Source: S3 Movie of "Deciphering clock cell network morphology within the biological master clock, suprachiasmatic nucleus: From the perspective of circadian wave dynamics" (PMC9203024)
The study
The authors build computer models of the clock-cell network in the suprachiasmatic nucleus (SCN), the mammalian master clock, and compare them with circadian waves recorded in cultured SCN slices, both undisturbed and after perturbations.

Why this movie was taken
It is an experimental recording, not a simulation, of an SCN slice culture (apparently mouse) carrying the clock reporter PER2::LUC, reanalysed from the group's earlier work. The slice is given global temperature shocks (36.0 to 38.5 °C, 6 h), the first at about day 3.3 and a second at about day 9.6. The frames are coarse greyscale maps, probably of circadian phase calculated from the luminescence; the grey scale is not explained in the caption. The clock is in days: black text before any shock, yellow after the first, red after the second. Usable frames run from 0.21 to 8.42 days. No scale bar or orientation is given.

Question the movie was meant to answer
How is the circadian signal arranged across the slice over time, and does that arrangement differ before and after a global heat pulse?

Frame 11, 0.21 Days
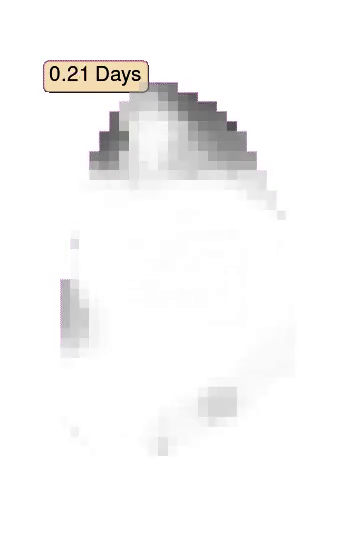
The suprachiasmatic nucleus is a network of clock neurons, and here it is cut as a slice and kept alive in culture. Within each neuron, CLOCK and BMAL1 drive the Per and Cry genes, and the PER and CRY proteins return to shut off their own transcription, giving a cycle of about 24 h. PER2::LUC fuses luciferase to PER2, so light output follows that protein's rise and fall. In other SCN work, neuropeptides such as VIP, together with synaptic signals, hold the cells in synchrony, yet regions peak at different times and PER2 sweeps across the tissue as a daily wave. Whether intact SCN coupling resists warming is disputed: one group saw no response to a 36.0 to 38.5 °C pulse unless electrical signalling was blocked, while others, using cultured slices, saw strong phase shifts [PMC4759822]. The 6 h warming at about day 3.3 will test this network.

Now, before any shock, most of the slice sits at one nearly uniform pale value, while a cap at one end and small marginal patches are darker. If the map shows phase, most cells are closely aligned and the cap is offset, with graded shades suggesting that coupling spreads timing smoothly between neighbours. One frame cannot say whether the cap leads or lags, and weakly rhythmic edge tissue could explain the small patches.

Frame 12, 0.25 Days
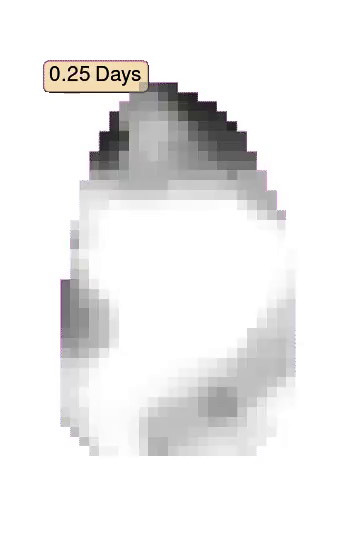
Cells of the cap and margins are moving into the darker part of the cycle ahead of the central tissue. In about an hour the cap deepens throughout, its flanks most strongly, while the side patch broadens inward and a band appears across the opposite end around the small patch seen before. The centre stays pale. Because the cap was already darker and is still darkening, it now appears to lead this transition, with the centre behind.

This is probably a phase wave: each neuron runs its own PER feedback loop, and coupling holds neighbours at slightly different times, so the dark boundary can spread without any molecule travelling with it. The several starting sites argue against one simple source. If the map instead follows light level, weakly expressing edges could darken first as the slice dims.

My earlier reading of a closely aligned majority was too strong, since the uniform pale may be the top of the scale hiding timing differences.

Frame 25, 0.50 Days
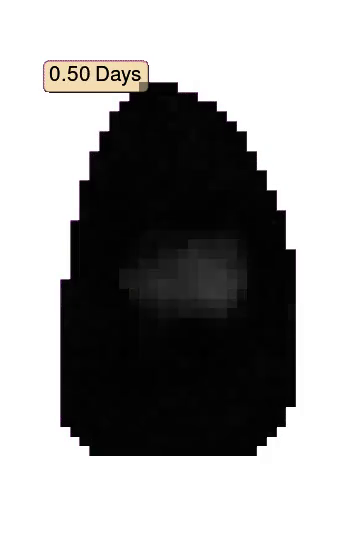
The slice is passing through the falling half of its PER2 cycle, margins first and centre last. The cap flanks and side patch reach the dark end of the scale by about 0.33 d. The opposite-end band follows by 0.42 d, and the central domain shrinks inward until only a faint, off-centre core remains at 0.50 d. Inside neurons this probably reflects PER-CRY repression halting new PER2 synthesis while CK1-tagged PER2 is degraded, so PER2::LUC falls with it.

As suspected, the uniform pale hid differences, because a graded centre emerges as it fades. Each region crosses the scale in roughly 4 to 5 h, and cap, core and far end fall at nearly the same steady rate, about a fifth of the scale per hour. Raw light from dim and bright tissue would not be expected to give such equal ramps, so the map probably shows cycle phase, clipped at both ends.

The wave reading therefore gains: half of the fall is reached about 5 h later in the core than in the cap, too large a gap for equal ramps to hide. The return should confirm it, since late cells would reappear last, whereas merely brighter cells would reappear first.

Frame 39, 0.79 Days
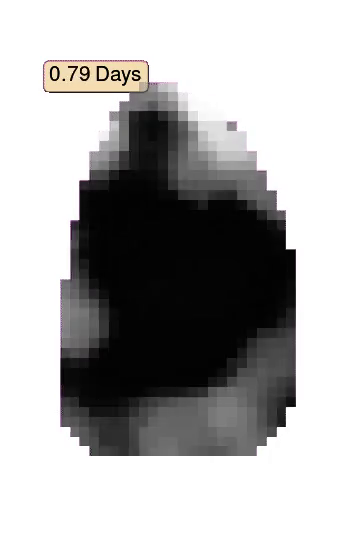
The slice is leaving its PER2 trough, and the regions restart in roughly the order they fell. All cells share the dark state at 0.54 to 0.58 d, so regional offsets are small enough for their low phases to overlap. One cap flank then returns by 0.67 d, and the other flank, the side patch and the opposite-end band follow by 0.75 d. At 0.79 d these regions are brighter and broader, while the centre, last to darken, is still dark and the cap's own middle trails its flanks.

This is the test I set: merely brighter central cells should have reappeared first, so a true timing delay is confirmed as the better reading. Clipping may still exaggerate the sharpness of the wave's edge.

In the leading cells, PER-CRY repressors have probably cleared enough for CLOCK-BMAL1 to restart Per2 and rebuild PER2::LUC. The leading flanks could be dorsomedial shell, which often leads in other slices, but orientation is not given.

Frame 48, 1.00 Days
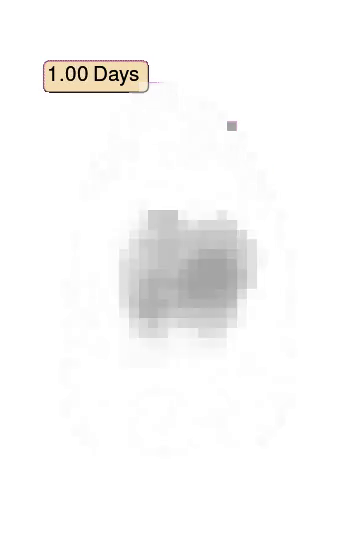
The central neurons are now rebuilding PER2 last, closing the slice's recovery from its trough. The rise closes inward from several sides: the side patch and opposite-end band reach the pale state by about 0.92 d, the cap's middle soon after, and at 1.00 d only a two-lobed, off-centre core is still climbing.

That core stays dark until about 0.88 d, some 5 h after the first cap flank began to return, and it also finished falling roughly 5 h after the flanks. A longer trough would make it fall early and rise late, so being late on both sides points to a similar cycle that is delayed. It now lightens at about the same rate as the earlier regions.

From 0.92 d the core brightens throughout as well as shrinking, so it is probably a cluster of similarly timed cells rather than ground crossed by a steady front. Coupling, perhaps via VIP, could hold that lag. Saturated pale areas still hide when each region peaks.

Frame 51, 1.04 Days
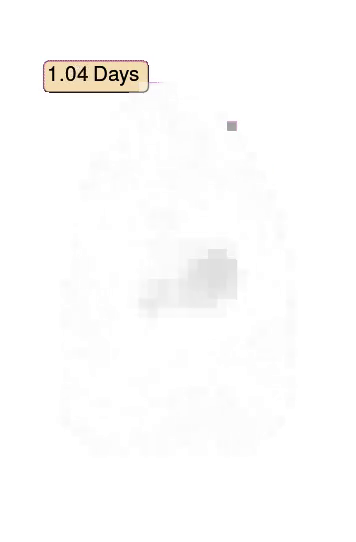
The last central neurons are nearly through their PER2 rise, so almost the whole slice is now in the pale half of its cycle. In about an hour the two-lobed core fades in place to a faint remnant. The lobe that was darkest at 1.00 d is still the darkest, with a weaker arm reaching toward the other lobe, while the tissue around them has cleared. Keeping that rank order while lightening together fits a small group of neurons with a fixed local delay, each rebuilding PER2::LUC on its own feedback loop, better than a front steadily crossing the core.

The uniform pale does not mean the cells have synchronised: the earlier-rising flanks have probably already neared or passed their peak, hidden by the saturated scale. If the period is near 24 h and coupling preserves the order, the cap should darken first again at about 1.2 d, and this lobe among the last.

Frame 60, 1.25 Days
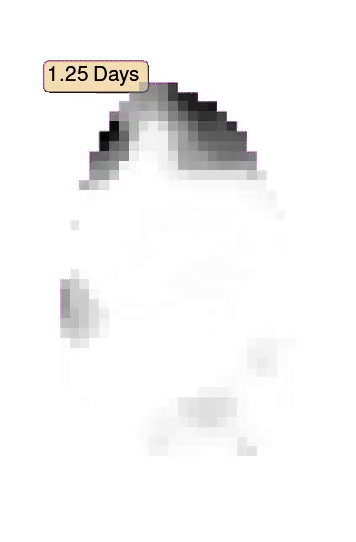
The clock network is starting its next PER2 fall in the order predicted, so the regional timing has lasted a full cycle. The core finishes clearing by 1.08 d; about an hour later, at 1.12 d, the first cap flank starts to darken, and the second joins by 1.17 d. The flanks deepen to 1.25 d and join across the tip, while the cap's middle stays pale, again trailing them. The side patch follows at 1.21 d and the opposite-end band, still faint, by 1.25 d.

This closely resembles the pattern a day earlier, giving a period near 24 h, though roughly hourly sampling cannot fix it more tightly. The side patch and far band darken across pale tissue, so a front spreading from the cap cannot explain them. More likely each region's cells run their own PER-CRY loop and coupling holds their offsets, with the flanks now entering repression and PER2 breakdown first. Within the cap, timing grades inward from the edge.

The core has yet to show it will darken last, and this repeat is the baseline for the heat pulse.

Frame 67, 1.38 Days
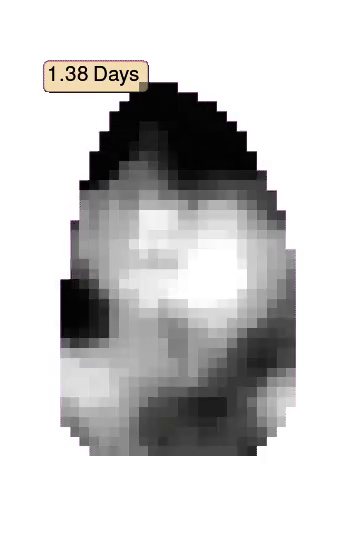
The slice is well into its second PER2 fall, and its late core is holding out as predicted. The cap flanks reach the dark end by about 1.33 d and the side patch by 1.38 d, close to a day after their previous fall. The opposite-end band is close behind, while the cap's middle still trails. The last pale tissue is an off-centre lobe with a weaker extension toward the cap, resembling the two-lobed core that rose last.

The band and side patch mostly deepen in place, and a small interior patch darkens ahead of its neighbours. This mosaic suggests local groups whose PER-CRY repression and PER2 breakdown run at offsets held by coupling, although the pale area also shrinks inward from the cap.

"Margins first" was too simple: two marginal areas beside the opposite-end band stay pale longer than the band itself. Timing therefore depends on which cells occupy a place, probably on their connections or intrinsic properties, and not merely on distance from the edge.

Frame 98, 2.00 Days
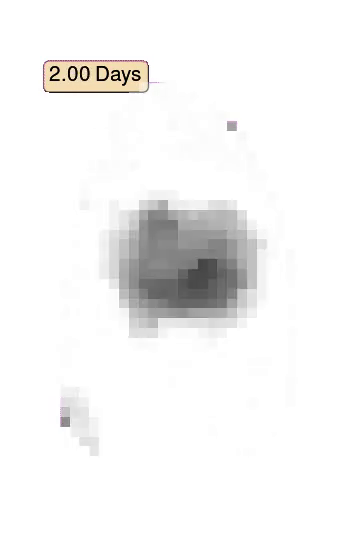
The slice completes a second trough, and its central neurons keep their place at the back of the order. The core is last to darken, around 1.58 d, just as one cap flank faintly begins to rise, so the leading cells probably shed repression while the last are still entering it. The flanks rise clearly by 1.71 d, the side patch and opposite-end band by 1.83 d, and the core lightens only after 1.92 d.

The spot within the core that faded last is now its darkest, and the two marginal areas that outlasted the band while falling also trail it on the rise. Being late on both sides again favours a delayed cycle over a merely brighter signal, and small neighbourhoods keep their rank for a second day.

The spacing is not fixed, however. The flanks rise a day or slightly less after their last rise, whereas at 2.00 d the core is clearly darker than at 1.00 d, putting it about 1 to 2 h later. The order is therefore stable while the lag widens, as it would if the core's own cycle were longer and coupling only partly held it back. Even the pre-pulse baseline is drifting.

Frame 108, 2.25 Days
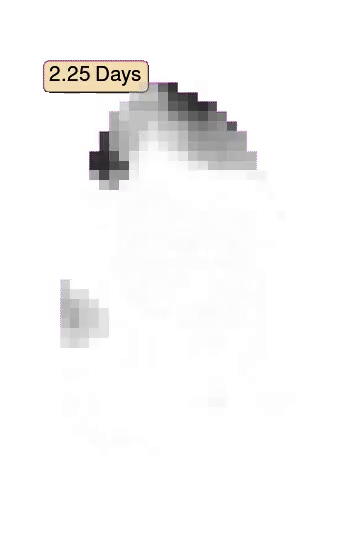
The clock network closes its second recovery and starts a third PER2 fall with its spatial order largely intact. The core's neurons lighten together within about 2 h. Their latest spot still trails at 2.08 d and clears by 2.12 d, just as the first cap flank begins to darken; the other follows by 2.17 d. The leading cells are therefore probably entering PER-CRY repression and PER2 breakdown just as the slowest finish rebuilding PER2::LUC. By 2.25 d the flanks are deep and joined across the tip, the cap's middle still lags, and the side patch is only beginning to fall.

The core cleared about 25 h after its last clearing, while the first flank began to fall 24 h after its last start, so the hour that separated these events a day ago has gone. The opposite-end band, faintly falling at 1.25 d, is barely detectable now and is also running late. The slower regions are thus slipping relative to the cap, by about an hour a cycle. The baseline is a stable order with lags that grow before any heat pulse.

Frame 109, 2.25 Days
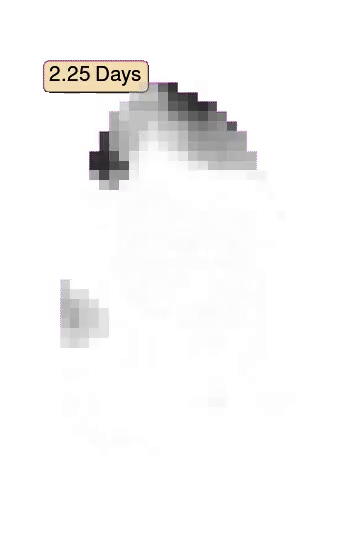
The slice shows no change here: the clock still reads 2.25 days and every region holds the same value, so no circadian time has passed and this says nothing about whether the rhythm is steady or drifting.

My last description needs one refinement: the flanks are deep only at two separate foci, and the tissue joining them across the tip is distinctly lighter. The cap therefore looks like two early groups of neurons linked by slightly later ones, with timing grading inward from each. Coupling between neighbours could produce such a gradient, with each cell still running its own PER-CRY loop, but averaging within the coarse map could also smooth it.

The side patch is partway into its fall, and only a trace marks the opposite-end band. Whether that band is really slipping relative to the cap must wait for later times, still before the heat pulse.

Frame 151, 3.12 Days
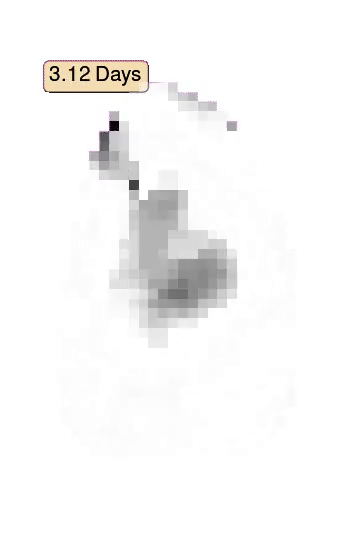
The slice keeps its regional order through a third trough, but the regions keep spreading apart in time before any heat is applied. The core's last faint signal persisted to about 0.5 d, then roughly 1.58 d, and now about 2.67 d, by which time one cap flank has already rebounded strongly. At half-fall the core trailed the cap flanks by about 5 h, then 6 h, and now 7 to 8 h. At 3.12 d that flank is falling again and the other's rim faintly so, while the two-lobed core is still climbing; a day earlier the flanks waited until the core had cleared. The opposite-end band was also only partly dark at 2.42 d, supporting its slip.

Faster-cycling cap cells probably pull ahead of slower core cells because coupling holds them only partially. Isolated dark spots among pale cap tissue, most numerous this cycle, may be weakly rhythmic cells or failed phase calls where signal is low. Any widening after the pulse must be judged against this existing drift.

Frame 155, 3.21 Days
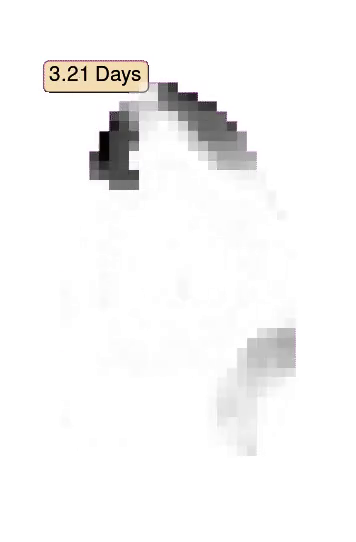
The slice hands over from its third PER2 rise to its fourth fall, with the slowest and fastest neurons now overlapping. At 3.17 d the two-lobed core is still rebuilding PER2::LUC while both cap flanks are falling. By 3.21 d only a trace of its latest spot remains, the flanks are deep, and the outer arm of the opposite-end band has started to fall across a broad strip. The side patch, which led that band in earlier cycles, is still pale.

The flanks began falling by 3.12 d, under 23 h after 2.17 d, whereas the core cleared about 26 h after its last clearing. The widening therefore comes from both ends, a shortening cap cycle and a long core cycle. The band's arm also moves up the order, so its earlier slip behind the cap did not continue.

One flank is darker than the other and now meets pale tissue abruptly, whereas the other grades inward, probably reflecting weaker coupling across that border. The isolated spots have merged into their flank or eased to match it, favouring unreliable phase calls. This state, widened and partly reordered, is the last before the clock marks the heat pulse.

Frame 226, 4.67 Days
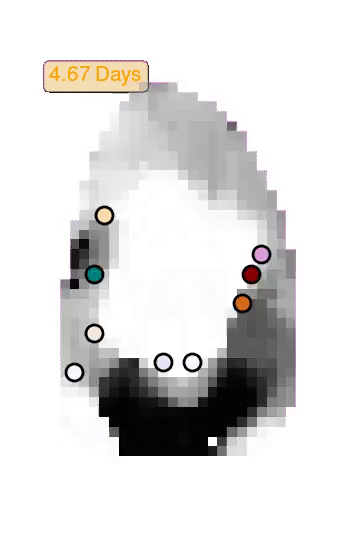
The clock network's old order breaks as the heat pulse arrives, and core and periphery end up far apart in phase. The rim, already falling, goes fully dark while the core and the cap's middle stay pale through the 6 h of warming. The core falls only at about 3.8 d, some 29 h after its last fall and roughly 4 h beyond its earlier drift. The cap flanks instead run short, about 22 h cycles, with troughs on either side of the core's. The core's lag has thus passed half a cycle, so that at 4.42 d it is already rising while the cap is in trough. Now the core is pale, the cap partway up and the far end dark.

The warming was uniform, so the split probably comes from where cells stood in their PER cycle, falling rim versus cresting core. In earlier slices from this laboratory the same pulse shifted cells by phase-dependent amounts, widening the spread and often leaving neighbouring domains out of step [PMC4759822].

Circles appear with the first pulse-marked frame, along the abrupt borders. A companion simulation marks phase singularities this way, points around which waves could rotate. Coupling evidently cannot smooth these borders yet.

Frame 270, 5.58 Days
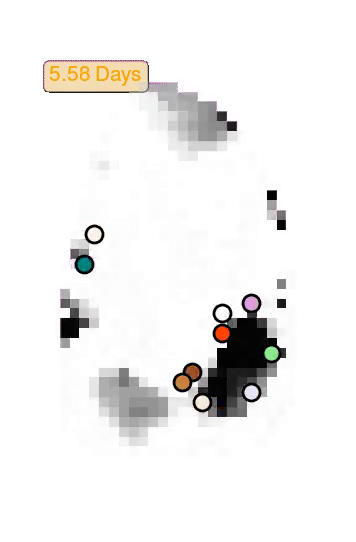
The slice completes nearly one cycle in its new order, with the core now leading the cap and the opposite end far out of step. Core neurons darken by 5.00 d while the cap is still pale. The cap follows into its trough by 5.29 d, when the core is already lightening, and it is now the last part of that larger domain to recover. The core-first rise of 4.42 d thus recurs, so the reversal outlasts the pulse itself. The core leads the flanks by about 6 to 7 h on the fall but only 4 to 5 h on the rise, so the gap may be starting to close.

At the far end, the dark phase shifts from tissue beside the core to the outer rim, then reappears on one flank as the core turns pale. This may be a wave travelling outward, or several small domains each out of step with its neighbours, as the same pulse produced in other slices [PMC4759822]. Either way, coupling is probably strong locally but cannot pull the whole network together. The circles cluster along this border, about nine to fourteen at once around 5.3 to 5.4 d, supporting phase singularities, though no full rotation is clear.

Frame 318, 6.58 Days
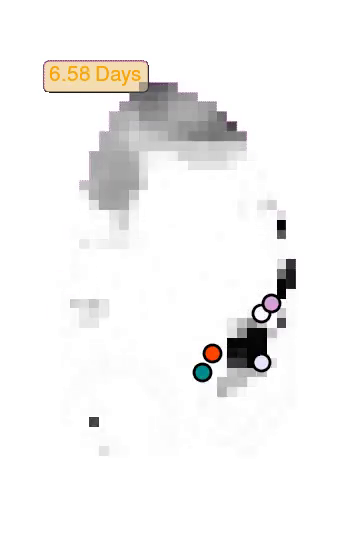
The post-pulse network repeats its core-before-cap order for another day, while the far end runs ahead of both and begins to close its gap with the core. Darkness fills the far end by 5.75 d, enters the core by 5.92 d and reaches the whole cap only by 6.25 d. Recovery follows the same sequence, with the core pale at 6.58 d while the cap is still climbing. The cap is less recovered than a day earlier, so it is probably slipping later, and the core's lead has narrowed to about 3 to 4 h.

At 6.58 d one far-end flank, already falling at 5.58 d, is still pale, and the opposite flank's dark patch is smaller. Delay of these early cells is probably coupling drawing them back toward the majority.

Fewer circles remain, roughly ten becoming five, as expected if paired singularities annihilate, although their number fluctuates. Around the survivors, darkness seems to pass from flank to far end to core and back. Followed hour by hour, however, the tissue around the flank's patch does not fall in steady sequence, and a pale island stands alone in the dark slice near 6.1 d. A small out-of-phase domain fits this better than a clean daily rotation.

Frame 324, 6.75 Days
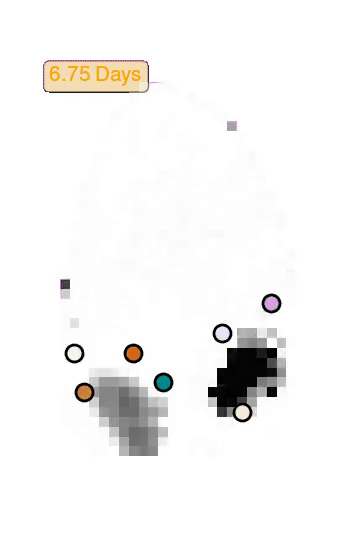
The cap neurons finish rebuilding PER2::LUC at about 6.67 to 6.71 d, closing the core-before-cap recovery, while the far end, still out of step, begins its next fall. On one flank, the trough moves: its leading edge darkens toward the far end as cells behind it, along the side rim, turn pale again. That is how a phase wave should look, with neighbours entering and leaving PER-CRY repression in turn, probably under local coupling.

The opposite flank first dims at 6.67 d and then deepens mostly in place, with pale tissue separating it from the moving patch. A single rotating wave therefore does not easily explain both flanks. It was already falling at 5.58 d, so this cycle is at least about 2 h longer than a day, consistent with these early cells being drawn back toward the majority.

The circles fall to two and then rise to seven, with several bordering the newly falling flank, so my earlier count was poor evidence for annihilation. Detection probably depends on where steep phase borders currently lie.

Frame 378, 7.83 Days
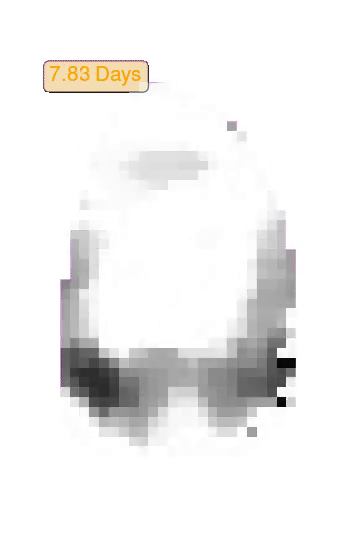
The network is coming back together: core, cap and far end share a trough at 7.50 d, the closest agreement since the pulse. The far end pays for this with an abnormal cycle. Its flanks fall by 6.75 to 6.92 d, turn pale by 7.29 d while core and cap are dark, then darken again by 7.50 d. Two falls only about 15 to 16 h apart are too close for an ordinary PER loop. More likely, opposing inputs flatten the rhythm there, or each map square mixes cells in different phases, before the majority captures them. In an earlier report on what appears to be this slice, out-of-phase domains vanished abruptly at this stage [PMC4759822].

Recovery is now graded: core, cap tip and outermost far rim lead, while the flanks, a bridge between them and the side rims trail. My picture of early cells simply being delayed is therefore too simple.

Core and cap are both slow: the core reaches mid-rise about 31 h after its last, and the cap about 28 h, so the slowing is shared and the core's lead shrinks to about an hour. No circles remain at 7.83 d despite clear gradients, consistent with paired singularities having annihilated.

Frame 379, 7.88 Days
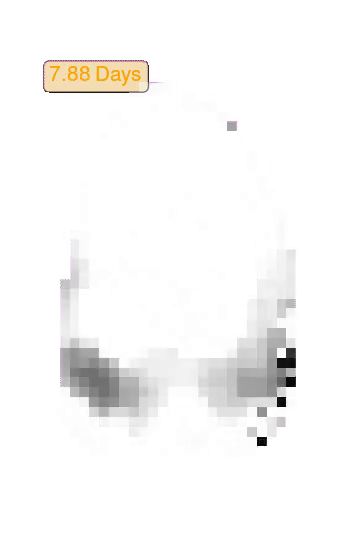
The far-end flanks are now the last neurons rebuilding PER2, as the rest of the network reaches the pale half of its cycle together. In about an hour the cap's middle clears, the side rims fade, and the bridge between the flanks goes from mid-grey to nearly pale. The flanks themselves lighten in place, keeping their darkest spots and shrinking toward them from all sides. This suggests two late groups graded by local coupling, with PER-CRY repression lifting slightly later toward each centre, although similar local delays without a moving front would look the same.

The network has therefore regained cohesion without its old order: before the pulse the core trailed the far-end band, whereas now the core leads these flanks.

Along one flank's outer margin, some isolated squares stay dark while others turn from pale to fully dark within the hour. A normal PER2 fall here takes several hours, so these are more likely unreliable phase calls in weakly rhythmic edge tissue than a new fall.

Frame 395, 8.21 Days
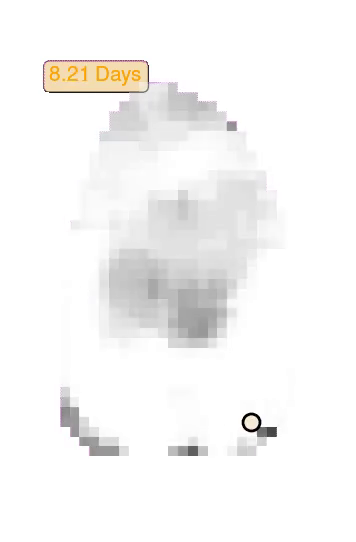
The clock network now peaks as one and starts its next PER2 fall in the new order. The late flanks clear by 8.00 d, leaving almost the whole slice pale. The core and far-end rim begin falling by 8.17 d, and within about an hour the core's two lobes deepen, the cap tip joins and a band between them stays paler. The flanks, last to rise, are still pale apart from their outermost rim.

Leading on both the rise and the fall points to real phase differences, with PER-CRY repression starting earlier in core than flank cells. Core still precedes cap, but by an hour or less instead of the 7 h seen after the pulse. Coupling is therefore probably drawing the phases together without restoring the pre-pulse order, while separate starting sites argue against one spreading front.

The flank's stray dark squares dwindle without seeding a fall, supporting unreliable calls. A circle appears beside them in pale tissue, so it may be spurious, and the earlier absence of circles was weak evidence for annihilation.

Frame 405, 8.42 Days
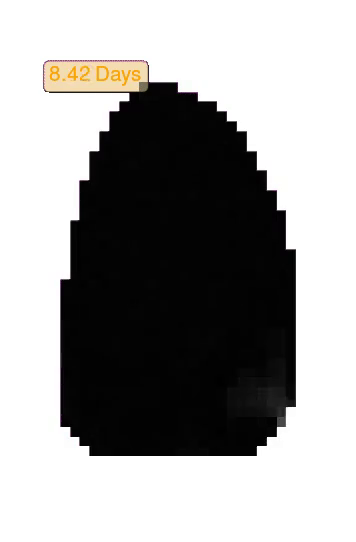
The reassembled network drops into its PER2 trough almost as one, with the flanks finishing last. The core's lobes are fully dark by 8.33 d, followed by the cap, whose middle lags slightly. The bridge and side rims darken ahead of the flanks, and at 8.42 d only a faint remnant survives in one flank. The flanks were also last to rise, so their cells are probably delayed rather than merely brighter as PER-CRY repression and PER2 breakdown spread through the network.

The lag from core to last flank is roughly 2 h, tighter than the 5 h, growing to nearly 8 h, across the slice before the pulse, and in a different order. This slice therefore regains cohesion without regaining its former pattern.

I credited coupling too readily: the core ran slower than the cap before the pulse, so its shrinking lead could partly be drift through alignment. Later cycles would be needed to tell. The circle vanishes while steep flank gradients remain, supporting a spurious call.

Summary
Each SCN neuron runs its own feedback loop, in which PER and CRY proteins build up, shut off their own genes and decay. Coupling aligns neighbouring cells without making them identical. From 0.21 to about 3.1 d the slice kept one broad order: cap flanks first, then side patch and far-end band, core last. The core also ran slower, with cycles of about 25 to 26 h, and its lag behind the flanks on the fall grew from about 5 to 7 or 8 h.

Around the warming at about day 3.3 the core stayed pale while the cap flanks passed through a trough. The core's next fall came 29 to 30 h after its last, while the flanks ran short cycles of about 22 h. The core's lag thus passed half a cycle, and by 4.4 d it led the cap by about 7 h. That lead shrank to an hour or less by 8.4 d, while the out-of-step far end was drawn in.

The core was delayed, not advanced. By 8.4 d it had completed one fewer fall than the cap. Drift may have carried the two toward alignment, but something then held them. At 9.25 d core and cap still fell within an hour of each other, and they remained aligned after the second pulse. Coupling capturing the network explains this better than drift passing through.

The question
The arrangement clearly differs. An ordered wave from margins to core (0.21, 1.04, 2.25 d) gives way to a split network with the core ahead of the cap. Circles, which a companion simulation uses for phase singularities, appear with the first pulse-marked frame, reach about fourteen near 5.4 d and are gone by 7.83 d. By 8.42 d the slice falls almost together, its spread cut to about 2 h, with a far-end flank last.

Whether heat caused it is less certain from this movie alone: regions were already separating, and there is no unheated slice. The case is strengthened by earlier work from the same laboratory. There, carefully timed identical pulses fragmented the wave into out-of-phase domains in six of eight attempts, and one slice closely matching this one recovered near-synchrony by day 7 to 8 [PMC4759822]. The map behaves as clipped phase, changing at one rate everywhere, so it hides peak times and signal strength. The rim's early fall began just before the pulse was marked, perhaps because phase was calculated from smoothed traces.

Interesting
1. The core fell between two cap troughs. Uniform heat shifts SCN cells by amounts that depend on phase [PMC4759822], so it can tip a drifting network into a phase slip. I am confident of the slip and fairly confident that heat contributed. Pulses at several phases, with unheated controls and single-cell imaging, would separate the pulse from the drift.

2. Near day 7 the whole slice slowed, the core's cycle reaching about 31 h and the cap's 28 h, while the far-end flanks made two falls only 15 to 16 h apart. Groups in conflict may slow or flatten each other until one captures the other. My confidence is moderate for the timing and low for the mechanism. Blocking VIP signalling or separating the far end surgically would test it.

3. The core ran slower than the cap before heating, yet small neighbourhoods kept their rank. Intrinsic periods may differ, with coupling only partly masking them. In other mouse slices, however, regional phase differences were not explained by regional period [PMC3017566], so connections may matter as much. I am confident of the drift, not of its source. Measuring periods in isolated regions or under tetrodotoxin, then mapping cell types, would separate cell properties from connections.

